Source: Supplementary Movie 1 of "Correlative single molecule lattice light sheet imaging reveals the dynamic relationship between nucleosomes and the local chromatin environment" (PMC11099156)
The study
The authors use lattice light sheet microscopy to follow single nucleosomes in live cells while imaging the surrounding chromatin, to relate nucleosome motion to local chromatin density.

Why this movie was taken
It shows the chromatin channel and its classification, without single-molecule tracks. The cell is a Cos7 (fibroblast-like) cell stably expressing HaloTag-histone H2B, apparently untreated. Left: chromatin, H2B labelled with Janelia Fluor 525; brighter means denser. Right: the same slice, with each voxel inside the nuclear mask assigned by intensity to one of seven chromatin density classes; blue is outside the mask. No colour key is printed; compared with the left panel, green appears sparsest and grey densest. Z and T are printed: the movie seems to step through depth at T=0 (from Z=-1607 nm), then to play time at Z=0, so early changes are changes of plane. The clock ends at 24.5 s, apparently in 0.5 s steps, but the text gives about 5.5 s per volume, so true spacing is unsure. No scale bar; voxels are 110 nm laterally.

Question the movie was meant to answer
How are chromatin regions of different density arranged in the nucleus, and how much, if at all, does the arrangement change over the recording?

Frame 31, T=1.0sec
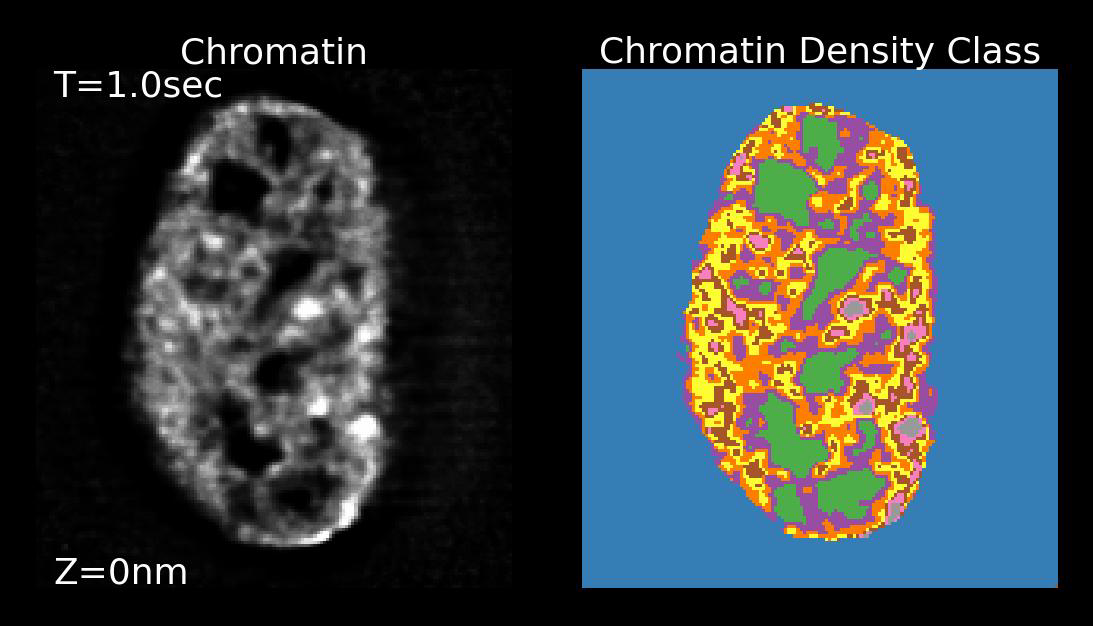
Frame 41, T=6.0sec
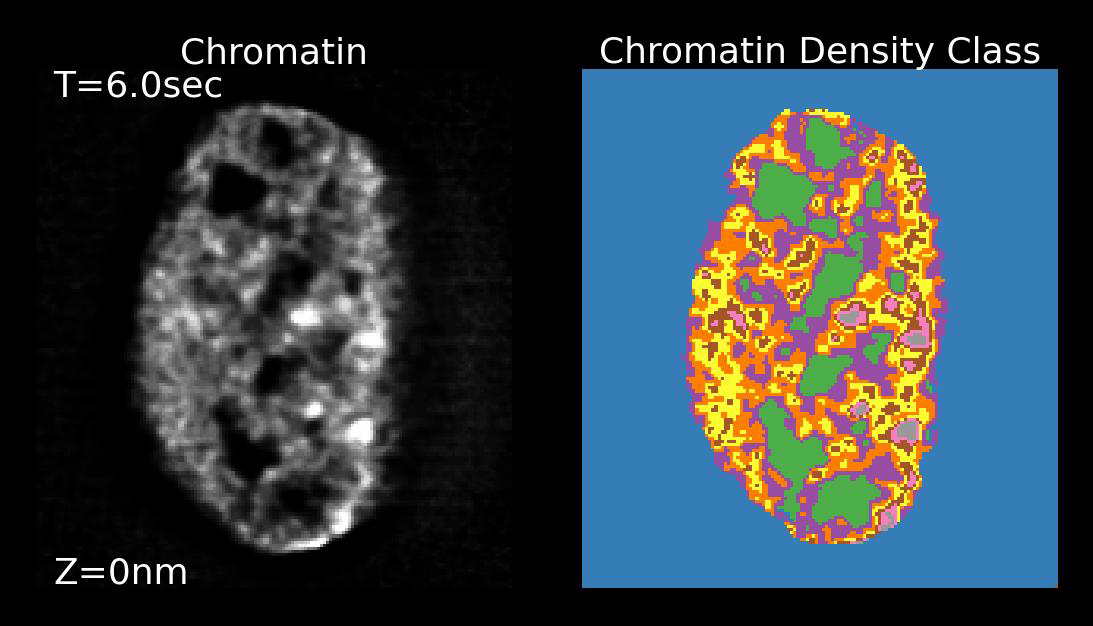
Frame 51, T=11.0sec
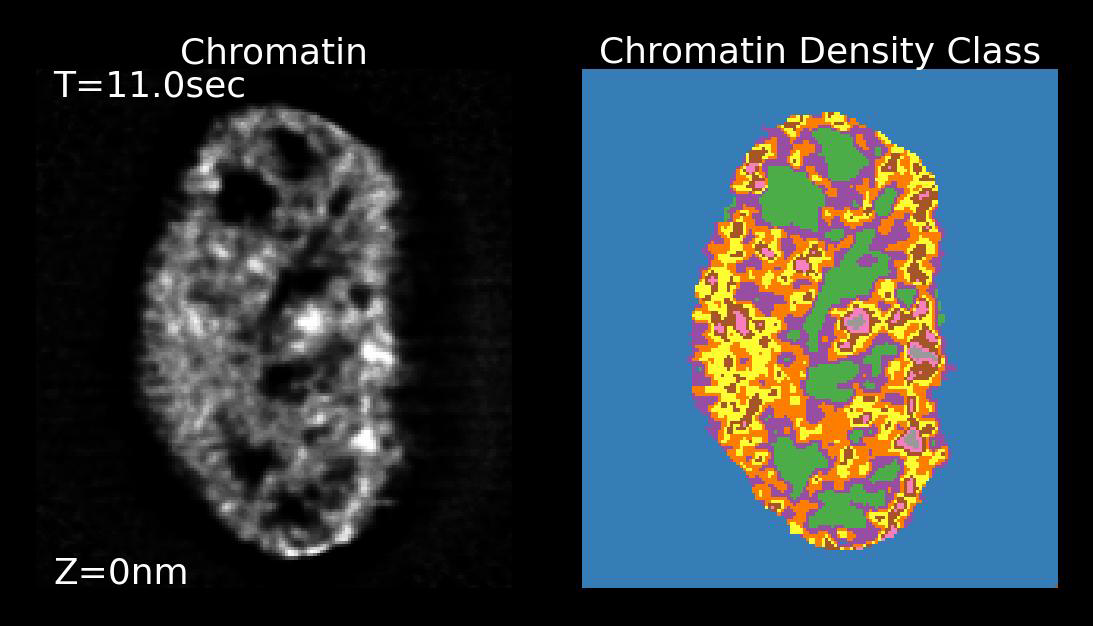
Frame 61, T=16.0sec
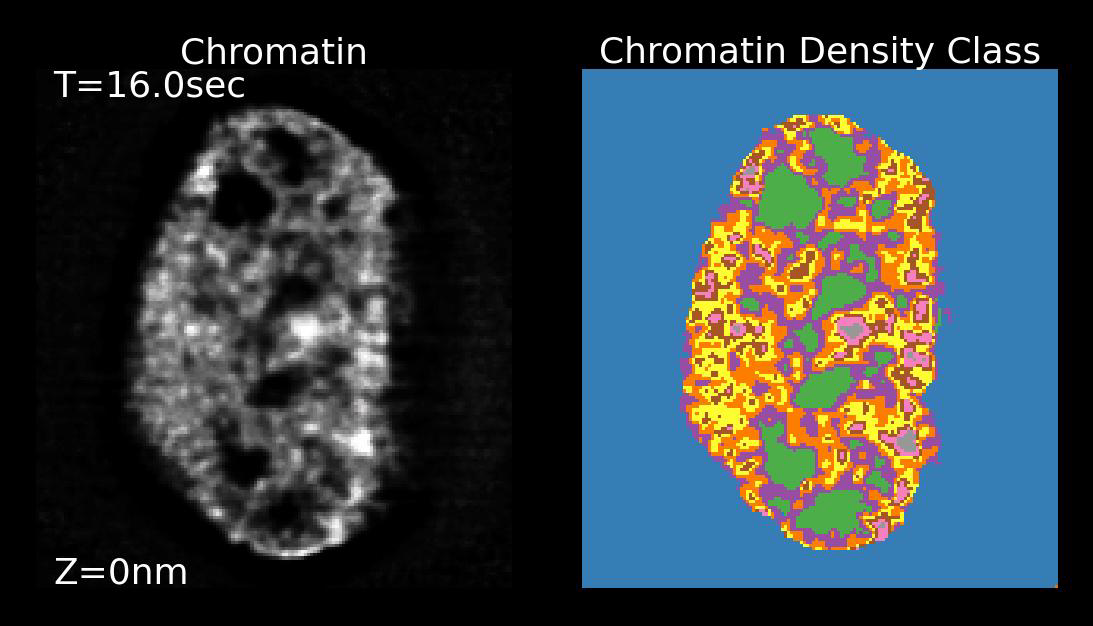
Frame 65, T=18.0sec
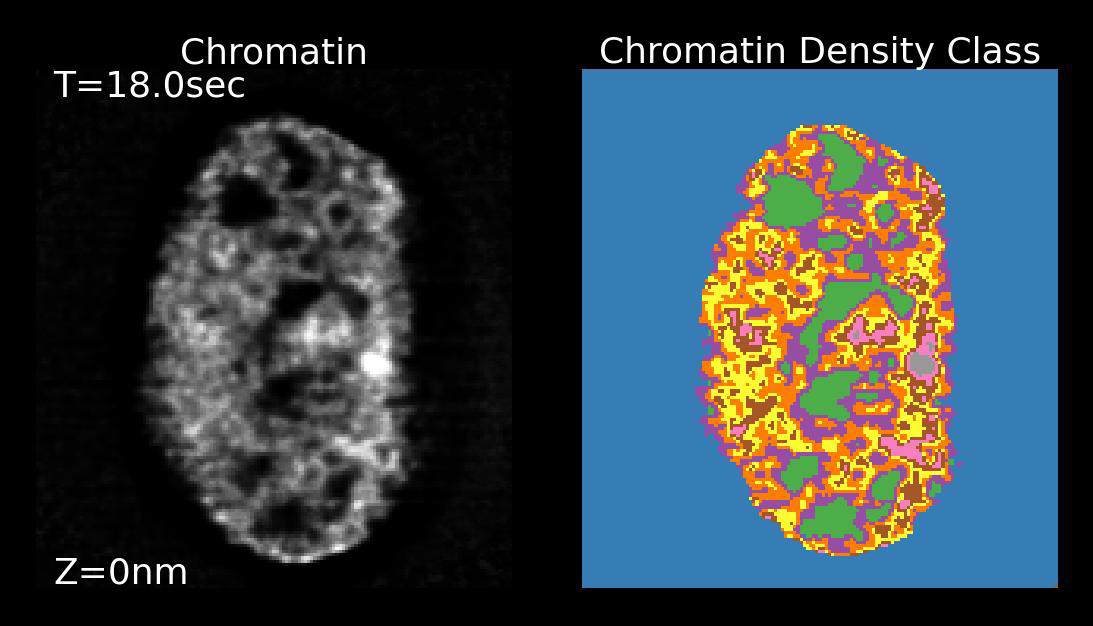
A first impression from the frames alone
Uneven drift: the heterochromatin foci slide along the long axis further than the large upper pocket does. Seen: the interior and upper flank foci move toward the lower pole by roughly twice the distance of the large upper pocket, so the gap between pocket and foci slowly widens. My estimate from the contact sheets is about 0.5 µm or a little more. The change is already partly present near T=11 to 15, so it is not only part of the late jump. The notes compared the three foci with one another and missed this. In the T=0 scan, neither the pocket nor the upper flank focus shifts much along this axis with depth, so a change of plane does not easily explain the widening. Inference: the nucleus may be stretching or shearing internally, with its upper end held back, as unequal cytoskeletal pulling could do. In-plane rotation is a rival, because the foci lie toward the opposite flank from the pocket. If the strain is real, it would add a directed component to single-nucleosome tracks unless local drift is removed.

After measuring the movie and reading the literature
Uneven foci drift is mostly nuclear turning
In this one nucleus, bright chromatin spots do drift further than a dark pocket near the top, but more than half of the difference usually comes from the whole nucleus slowly turning and tilting through a fixed slice; the nucleus does not lengthen, and a small remainder (about 0.1–0.3 µm) has an untested cause.

The deciding test, a fixed nucleus or bead control, cannot be run: none of the five other movies provides one. What follows concerns one nucleus.

The observation holds. The upper pocket moves 0.74 µm towards the lower pole, the interior focus 0.90 µm and the two flank foci about 1.2 µm. The gap opens gradually, by about 0.2–0.7 µm depending on focus and method. The ratio is 1.2–1.7, not two. The printed 24.5 s stands for about 4.5 min: fifty volumes of 5.5 s.

Stretching with the upper end held back is not supported. The right flank moves down most, the left least, while the top moves right and the bottom left: a turning body. I fitted the T=0 depth stack to later Z=0 frames as a rigid object. A turn of about 5°, two tilts of about 2.5° and a small depth shift raise the correlation from 0.64 to 0.83 at T=23.5. From T=9 onwards this removes more than half of the gap in 14 of 18 focus-time pairs, and leaving pocket and foci out of the fit hardly changes the result. A synthetic nucleus given only this motion shows false gaps of 208, 389 and 297 nm. The first reader listed rotation as a rival; it is the main cause.

Several measurements go against a purely rigid account. At T=3 rigid registration does not shrink the gaps, and at T=6 it does so weakly; the late lower-flank gap falls only from 220 to 176 nm. Residuals of about 150–300 nm remain for the other two foci, well above the synthetic null, so the reader's refutation test is not met within a voxel. A free affine fit finds 0.8–1.6% shear of one sign at 8 of 8 times, which takes up part of the residual, but length change stays between −0.64% and +0.13%. Small shear is therefore not excluded; an error in deskewing or depth scale could mimic it (inference). The pocket also lags its own upper neighbours by 0.05–0.18 µm, which points to the pocket rather than the whole upper end.

Seen: turning, tilting, no lengthening, a small remainder. Untested: the force that turns the nucleus and the cause of the remainder.

The source figures and passages I examined do not measure this. The need to remove nuclear translation, rotation and deformation before reading internal motion was published in 2004 (PMC535927). A practical point, not measured here: density-class changes at a fixed voxel, for which this movie is cited, will include whole-nucleus motion.

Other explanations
(1) Stretch along the long axis with the upper end held back, as main cause: 0.03. Against: fitted length change -0.64 to +0.13% at 8 of 8 times; tracked poles do not separate; averaged over 8 times in the rigid frame the top pole, second upper pocket and spot below the pocket sit at +31, +25 and +83 nm, while the pocket is at -66 nm, so the pocket lags rather than the upper end. (2) Small internal shear as a contributor: 0.3. For: the same-sign 0.8-1.6% affine shear. Against: correlation gain only 0.003-0.011; imperfect deskew or axial calibration could turn a real tilt into apparent shear (inference). Needs fixed nuclei or beads, not available. (3) Local pocket or focus movement as a contributor: 0.6. For: pocket lags upper neighbours by 50-180 nm, upper flank focus leads by 140-190 nm with SD 20-26 nm. No fixed control. (4) Change of plane alone: 0.05. Tilt and depth matter late, but 2D rotation alone already lifts correlation from 0.762 to 0.825 at T=16; it helps little after T=18. (5) Pure stage drift: 0.02; fails as a single shift, though it may supply the common translation. (6) Noise: may add to the residual, cannot give smooth growth.

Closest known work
PMC535927 (opened) is nearest: 4D tracking of nuclear particles that states translocation, rotation, size change and local deformation overlay true particle motion, and corrects them; rigid plus affine was enough there. Same point; differs in particles, microscope and absence of density classes. What is left as new here is only the size of the effect in this nucleus and a small unexplained remainder. PMC4490570 (opened): cytoskeleton-driven nuclear fluctuations and chromatin flow in fission yeast; a possible mechanism if strain were real. PMC9225503 (opened): micron-scale coherent chromatin and Pol II motion after drift correction. PMC10022681 (opened; only the abstract came back): coherent motion across the nucleus. PMC10786458 (search abstract only, not opened): intranuclear strain maps under imposed heat gradients.

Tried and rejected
Rigid fit to 12 tracked points in 2D left 290 nm rms, as one track had slipped and depth was ignored. 2D rotation alone does well to T=16 and poorly after T=18. My first view that affine adds nothing came from five times and one start; with four starts at eight times it adds little correlation but lowers several gaps, so I now report shear as not excluded. The first grid comparison (489 to 173 nm) used unequal point sets and is replaced by common points (468 to 220 nm). Block sizes of 15, 21 and 29 voxels gave the same sign for the pocket lag. Bottom-pole sideways residuals were unstable and not interpreted. No repeated frames in the time series apart from the held T=0 plane (frames 27-28). Not done: change of density classes after registration.

